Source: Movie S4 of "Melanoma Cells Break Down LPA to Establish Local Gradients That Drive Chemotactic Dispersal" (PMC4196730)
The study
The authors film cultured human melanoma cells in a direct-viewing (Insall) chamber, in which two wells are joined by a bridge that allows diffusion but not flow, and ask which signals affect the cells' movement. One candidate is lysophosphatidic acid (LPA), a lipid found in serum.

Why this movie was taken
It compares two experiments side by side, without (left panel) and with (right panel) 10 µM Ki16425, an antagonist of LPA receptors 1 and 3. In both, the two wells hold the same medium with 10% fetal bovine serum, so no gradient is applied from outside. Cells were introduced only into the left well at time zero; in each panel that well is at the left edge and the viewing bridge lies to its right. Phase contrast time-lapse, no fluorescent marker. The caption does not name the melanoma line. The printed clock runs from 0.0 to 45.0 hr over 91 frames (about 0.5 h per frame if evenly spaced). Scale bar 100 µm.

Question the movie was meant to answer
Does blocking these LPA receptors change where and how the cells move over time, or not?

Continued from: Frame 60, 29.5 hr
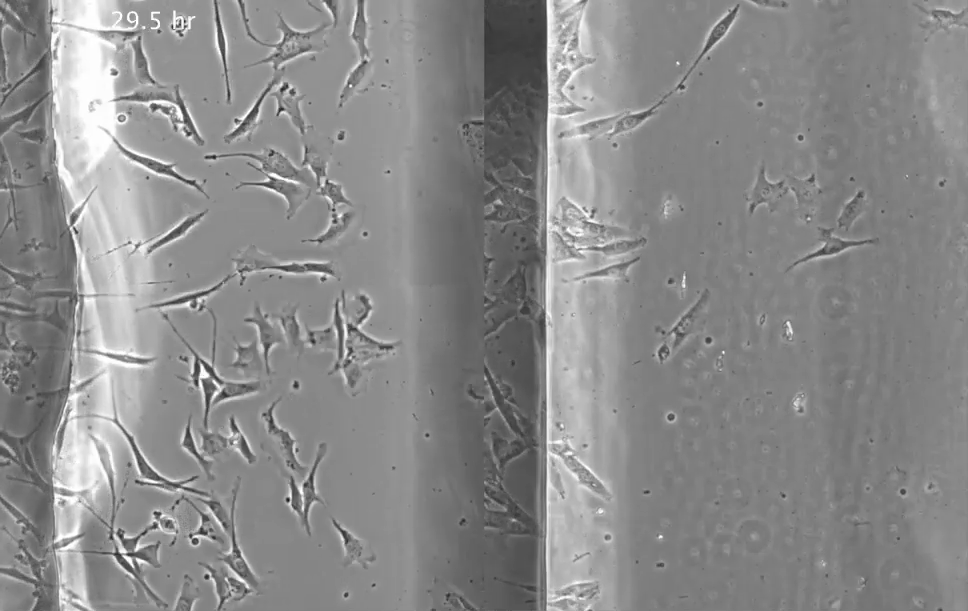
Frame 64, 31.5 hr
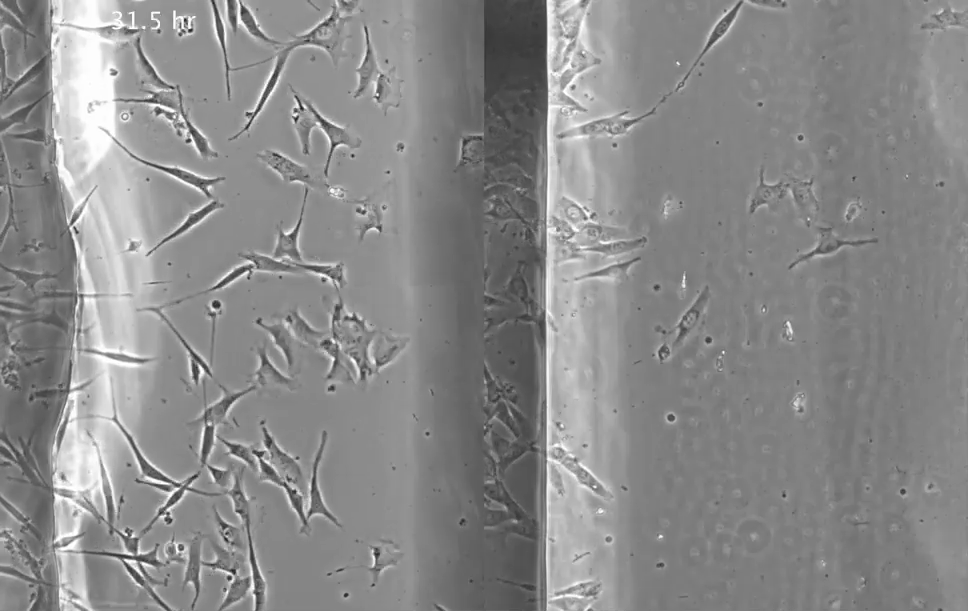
Untreated melanoma cells near the front keep gaining ground outward, often in contact with one another. Several upper-front cells shift into open space, and two lower-middle cells slide outward until they line up with a neighbour. The more advanced of the recent sister cells crawls on behind a branched front, trailing a thin tail. One upper cell instead moves along the front to join a chain, and the far-side cells tighten into a clump. Outward bias thus extends to at least one cell beyond the crowd, fitting either a self-made gradient or dispersal after contact.

The lower-front cell that was turning refractile breaks into beaded lobes by 30.0 hr, probably apoptosis. A neighbouring spindle then lies across the vacated site, with rounded remains beside it. The group farther out that had flattened stays spread, so its respreading was real and death is confined to single cells.

With LPA1/3 blocked, a spread far-out cell shrinks into a refractile body by 30.0 hr and neither divides nor respreads, probably dying. Its neighbours barely move, and losing it makes the small treated sample on the bridge a weaker test of directionality.

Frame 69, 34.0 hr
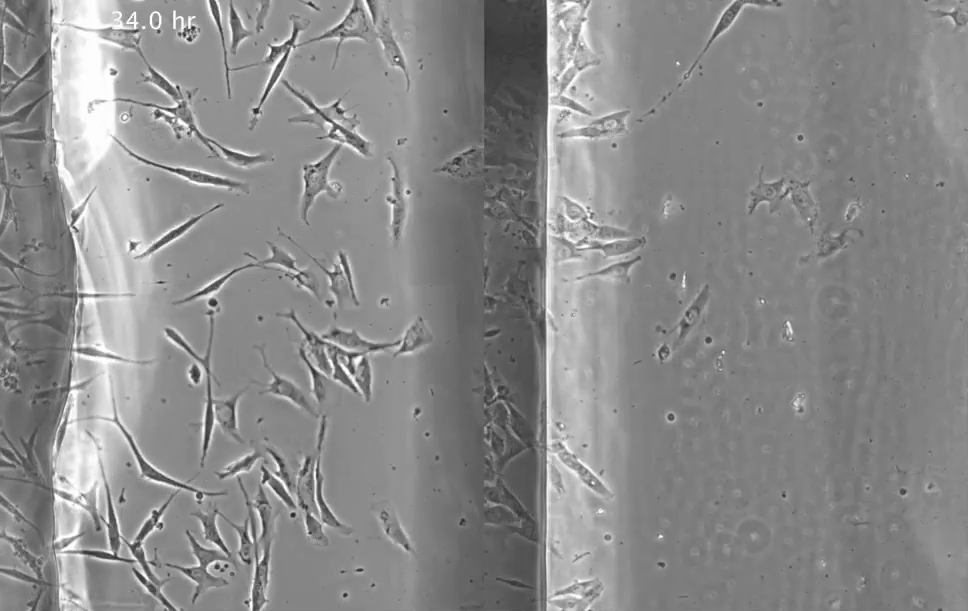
Untreated melanoma cells keep dispersing outward, but they change direction often and influence each other through contact. The clump of isolated daughters and far-side cells loosens into separate spindles, and one cell moves outward while still tethered by a long process. The advanced sister cell gains ground until about 32.5 hr, leaves the end of its tail behind as fragments, then turns into a spindle lying across the outward direction and stops advancing. Of two neighbours at the upper front, one elongates outward while the other turns back to join a pair, and a cell at the far side still points toward the well. This mixture fits a weak bias or contact-driven dispersal better than a steep gradient reaching across the bridge.

At the lower front, a broad cell now carries a clear, round inclusion holding several dark spots near the earlier debris, possibly a large vacuole with engulfed material, or a corpse lying on top.

With LPA1/3 blocked, a far spindle withdraws both processes by 32.5 hr, and the upper pair separates as the lower cell shortens. Contractility and retraction persist, yet no treated cell clearly advances.

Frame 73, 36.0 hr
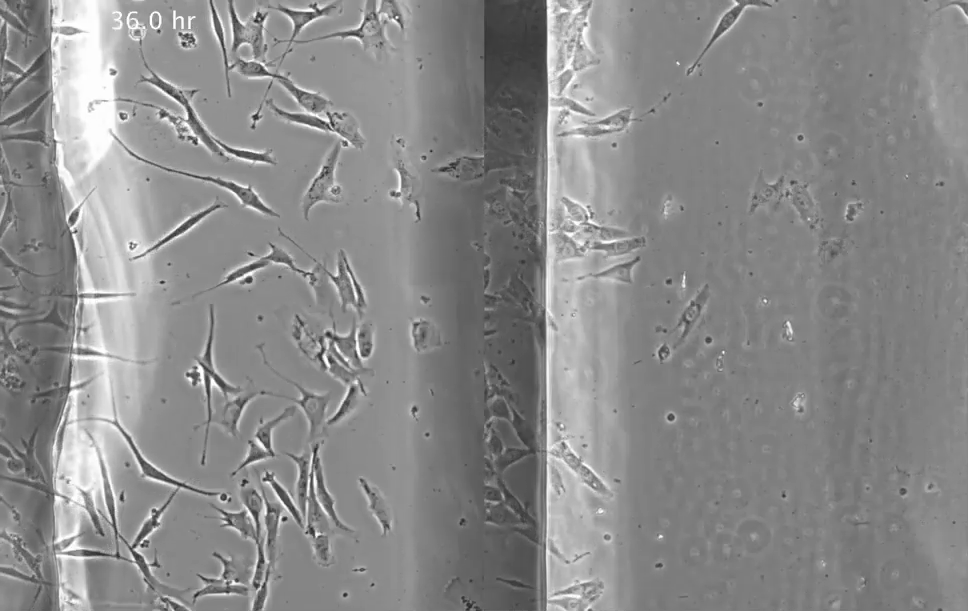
Untreated melanoma cells still push outward, but by letting go of neighbours and re-choosing direction rather than advancing as a steady front. The process tethering the outermost cell to the clump comes free by 35.0 hr and is pulled in by 36.0 hr, yet the released cell barely gains ground. Another clump member slips out as a spindle, and a nearby cell fans a broad front outward while its long tail stays anchored. Closer to the well, a long-tailed cell and an upper-front cell also advance outward. The advanced sister cell drifts about 15 µm back toward the well.

The population result of these moves is an outward shift: since 20 hr, cell cover about 70 µm from the edge has thinned from nearly 80% to about 60%, while cover about 250 µm out has risen from about 10% to nearly half. The crowd is therefore moving off the well's margin as well as growing, which proliferation alone would not produce; a travelling local gradient or contact-driven dispersal would. The clear inclusion shrinks within its cell and is gone by 36.0 hr, fitting a vacuole being emptied or broken down.

With LPA1/3 blocked, the upper cell retracts its tail, leaving fragments, but its body hardly moves. Rear contraction thus works without sustained advance, and the edge group stays put.

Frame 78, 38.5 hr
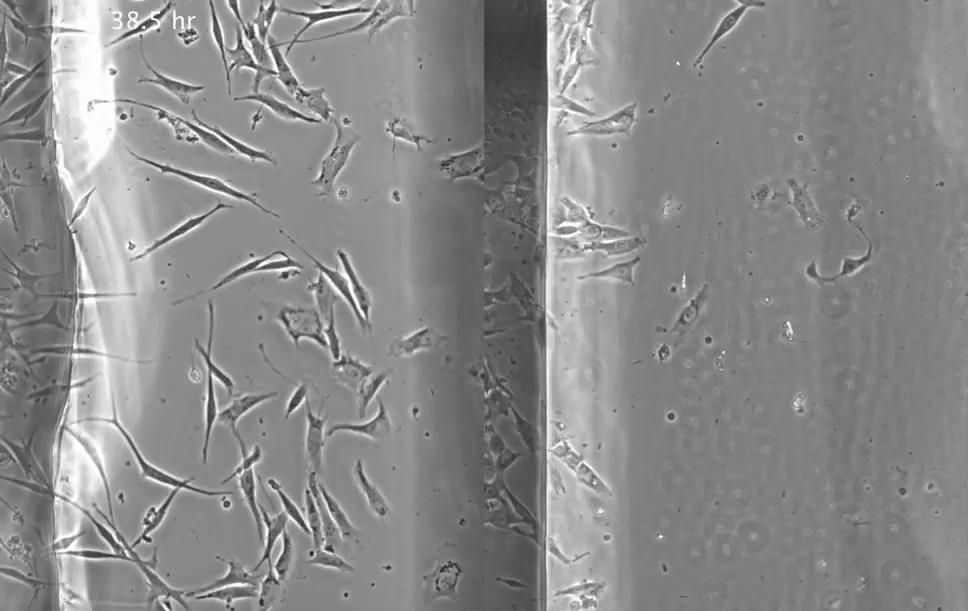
Untreated melanoma cells keep separating and repolarising, but their headings are still mixed. In the clump, one cell fans out a lamella and advances outward with a drawn-out rear, while others slide apart. Two touching cells nearer the well diverge by 37.0 hr: one becomes a short outward spindle and the other contracts and shifts toward the well, a pattern fitting contact repulsion. Farther out, a broad cell stays put until 38.0 hr, then elongates toward the well. A cell above it reaches its neighbour by 37.5 hr, then pulls away. Contact therefore seems to redirect these cells at least as much as any gradient does.

With LPA1/3 blocked, a far-out flat cell contracts by 37.0 hr, then arches out long processes, one reaching a debris body. This striking remodelling brings little net travel, so protrusion and contractility are not abolished. A flat cell nearby shrinks to a small body, perhaps dying, and the edge group stays put.

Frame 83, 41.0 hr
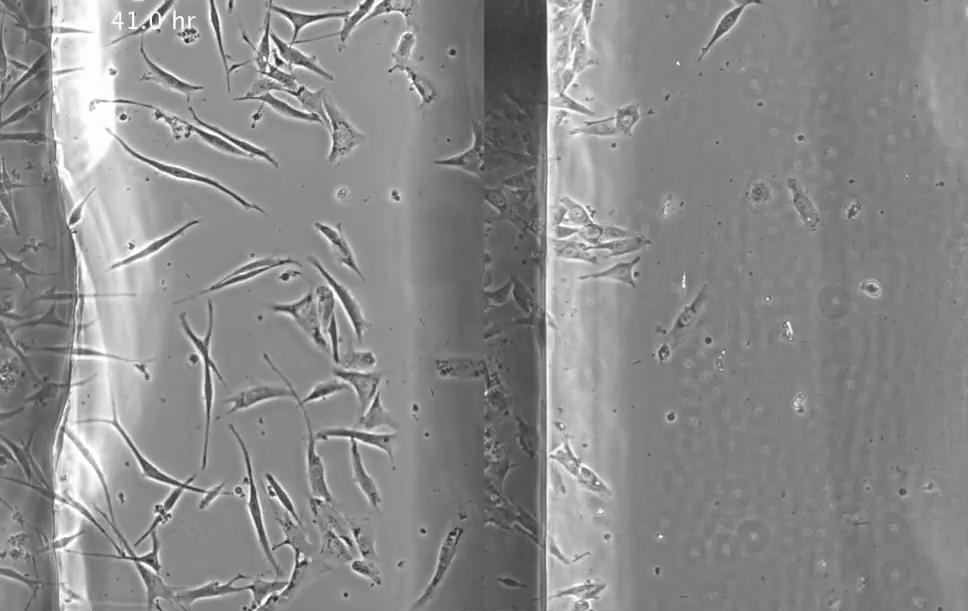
Untreated melanoma cells remain motile, but outward bias is hard to see now, even near the crowd. Two spindles close to the well slide back toward it. The broad far cell lengthens toward the well, reaches the clump by 40.0 hr and shortens against it, while another enters from the far side. Others still gain outward ground: one crosses to the clump, and a neighbour holds a long anchored tail until 40.0 hr, then retracts it by 40.5 hr. If these cells made a gradient, it may have flattened as they filled the bridge and broke down LPA more evenly; contact and random persistence would look similar.

With LPA1/3 blocked, the arched far cell loses its debris contact, leaves a process fragment behind and collapses into a small refractile body by 41.0 hr. It is probably dying, though mitotic rounding is possible, so its earlier remodelling is weaker evidence of healthy motility. One cell at the upper edge reshapes, but the front stays put.

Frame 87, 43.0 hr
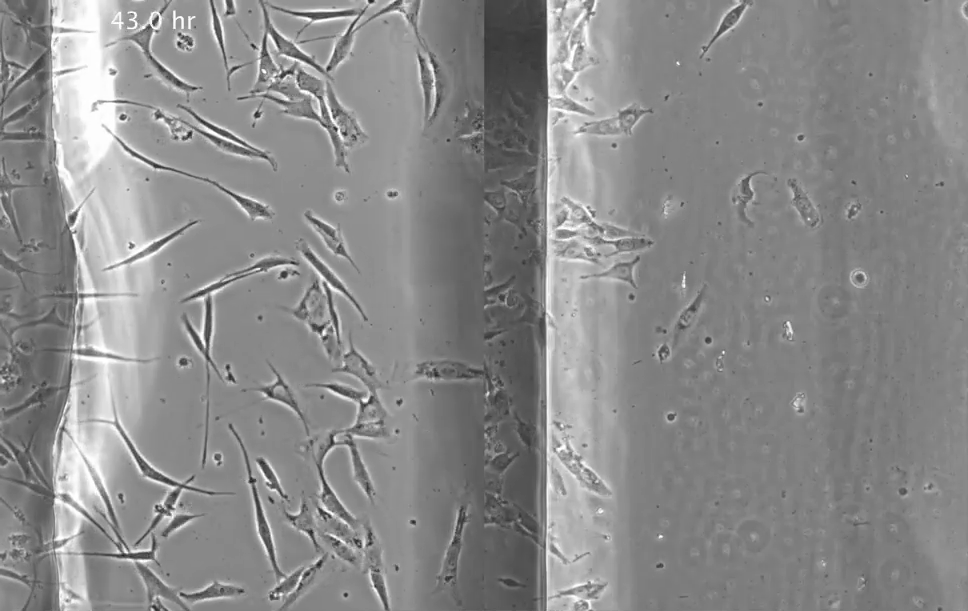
Untreated melanoma cells are still crawling across the occupied bridge, with headings still mixed. Near the well, a long cell moves its body outward along its own length and broadens its leading end by 43.0 hr, while its tail stays anchored, so front and body advance before the rear releases. Farther out, a cell contracts outward from 42.0 hr, leaving a thin fibre behind, then becomes branched. Meanwhile another elongates in from the far side toward the well, and one of two crossing cells slides along the front until it meets a spindle. This pattern fits contact guidance and persistent wandering better than one bridge-wide gradient, although a weak local cue remains possible.

With LPA1/3 blocked, a small, compact far-out cell stays rounded through 42.0 hr, then spreads into a curved, process-bearing cell. Its contraction was therefore reversible, weakening the reading of shrunken bodies as dying. A second body stays round and refractile, with mitosis or death unresolved. The edge group still gains no ground, so shape change and outward travel remain uncoupled.

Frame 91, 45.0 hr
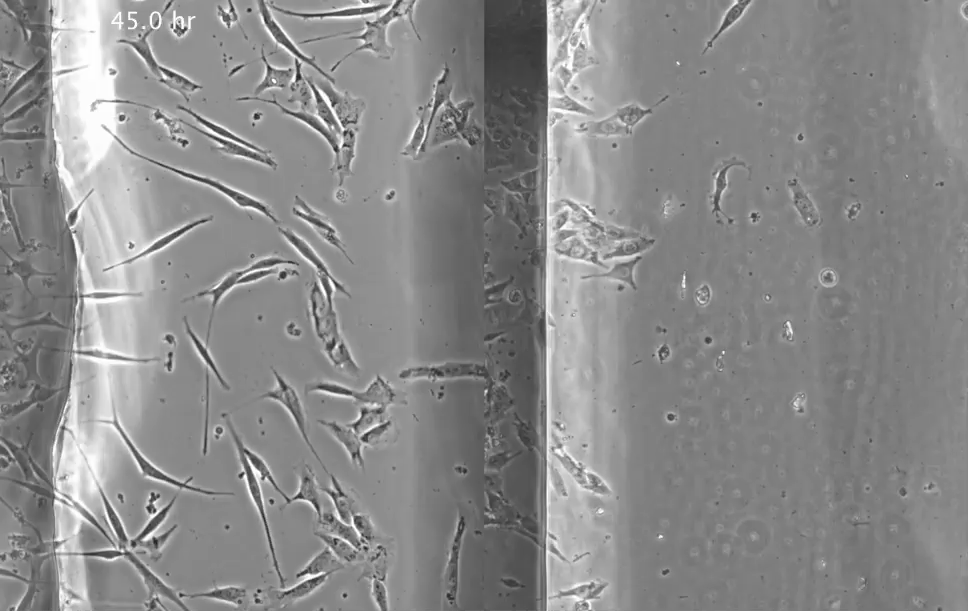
Untreated melanoma cells end the movie still motile across an occupied bridge, with contact steering some of them. The cell that reached a spindle at 43.0 hr fans out at the junction, then shifts its body slightly along that neighbour, its old tail still stuck behind. In the clump, an arched link between cells gives way by 45.0 hr, while cells from the far side press inward and gather. Individual headings are mixed, but the population has plainly moved: the densest zone now lies about 250 µm from the well's edge, about 70% covered, and the ground nearer the well is thinner, held mostly by long spindles.

With LPA1/3 blocked, one bridge spindle collapses into a lobed cluster by 43.5 hr and stays compact and refractile, probably apoptosis, though division is not excluded. The curved cell contracts, respreads and shifts slightly toward the well. An upper-edge cell extends a thin process outward, but its body stays put.

Over 45 hours, the blocked population scarcely colonises the bridge despite continued shape change, so LPA1/3 signalling appears important for dispersal. A crowd that moves out and thins behind itself fits a self-made LPA gradient travelling with it, but reduced motility, cell loss and unequal proliferation may contribute to the contrast, and LPA itself was not measured here.

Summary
Melanoma cells spread from a crowded well by repeated protrusion, adhesion and rear retraction, with division adding to their numbers. Both populations began attached and spread, beside a nearly empty bridge (0.0 hr). By 4.5 hr cells were leaving both wells. Without the antagonist they formed a loose front by 10.5 hr, clear by 17.0 hr, and covered about 28% of the bridge at 15 hr and 49% at 30 hr. Cover then stayed level while the population kept shifting: its median distance from the well's edge rose from about 90 µm at 7.5–10 hr to 150 µm at 30 hr and 185 µm at 45 hr, and ground near the well thinned. Growth alone would not do this. Individuals were less orderly: cells ahead of the front wandered, and several turned back toward the well around 22.5–25.0 hr. In other work, melanoma cells break down LPA through the phosphatase LPP3 and steer out of dense areas even in uniform serum (PMC5665449); that fits this pattern, but LPA was not measured here. With LPA1/3 blocked, cells still extended, retracted and divided (by 0.5 hr and again by 16.0 hr), yet cover beyond the edge stayed at 6–9% from 5 to 45 hr, and the edge groups stayed in almost the same place from 17.0 hr. Some untreated and, probably, treated cells died.

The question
Yes for where and how far the cells move: blocking LPA1/3 strongly reduces colonisation of the bridge. The panels are similar at 4.5 hr, differ by 10.5–17.0 hr, and differ greatly at 25.0, 36.0 and 45.0 hr. For how they move, the answer is partial. Treated cells keep protruding and retracting but rarely convert this into travel. In the same study's serum-gradient movie with evenly spread WM239A cells, 10 µM Ki16425 left cells crawling, with tracks of roughly 165 µm in 21 hr against 250 µm for vehicle, but without the vehicle cells' shared heading up the gradient. In other work the drug also removed outward direction in uniform serum (PMC5665449). Lost direction with some loss of travel is therefore the best reading. The movie does not show that cells make an LPA gradient. It has one chamber per condition, starting densities may differ, treated bridge cells are few, division inflates the untreated front, and off-target drug effects are untested.

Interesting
1. The untreated crowd behaves like a band: it moves outward and leaves thinner ground behind (about 20–45 hr). The study's other uniform-serum movie, with WM239A cells, shows the same band and wake more strongly, so this is fairly sure. A gradient that travels with the cells would explain it; contact-driven dispersal might too. Test by imaging LPA, or by knocking down its breakdown.

2. Some untreated cells keep their rear anchored for many hours. A cell near the upper front holds its tail tip near the well edge from 17.0 to 45.0 hr while its body moves out, slips back around 39.5–41.0 hr, and moves out again. Rear release may limit its progress. Fairly sure it is one cell; test with labelled focal adhesions and RhoA or myosin inhibition.

3. Untreated cells move in from the far side toward the source well (20.0–25.0 hr, again by 45.0 hr). Flat cells sat on that far slope from the first frames, too early to have crossed, so most are probably strays from loading or their offspring. They may follow contacts or a local cue; test by labelling the loaded cells and imaging the whole bridge.

4. A shrunken treated cell respread by 43.0 hr, so compact shape does not reliably indicate death. It could be reversible contraction or weak adhesion. Fairly sure of the respreading, unsure of the cause; test with live caspase and adhesion reporters, plus antagonist washout.

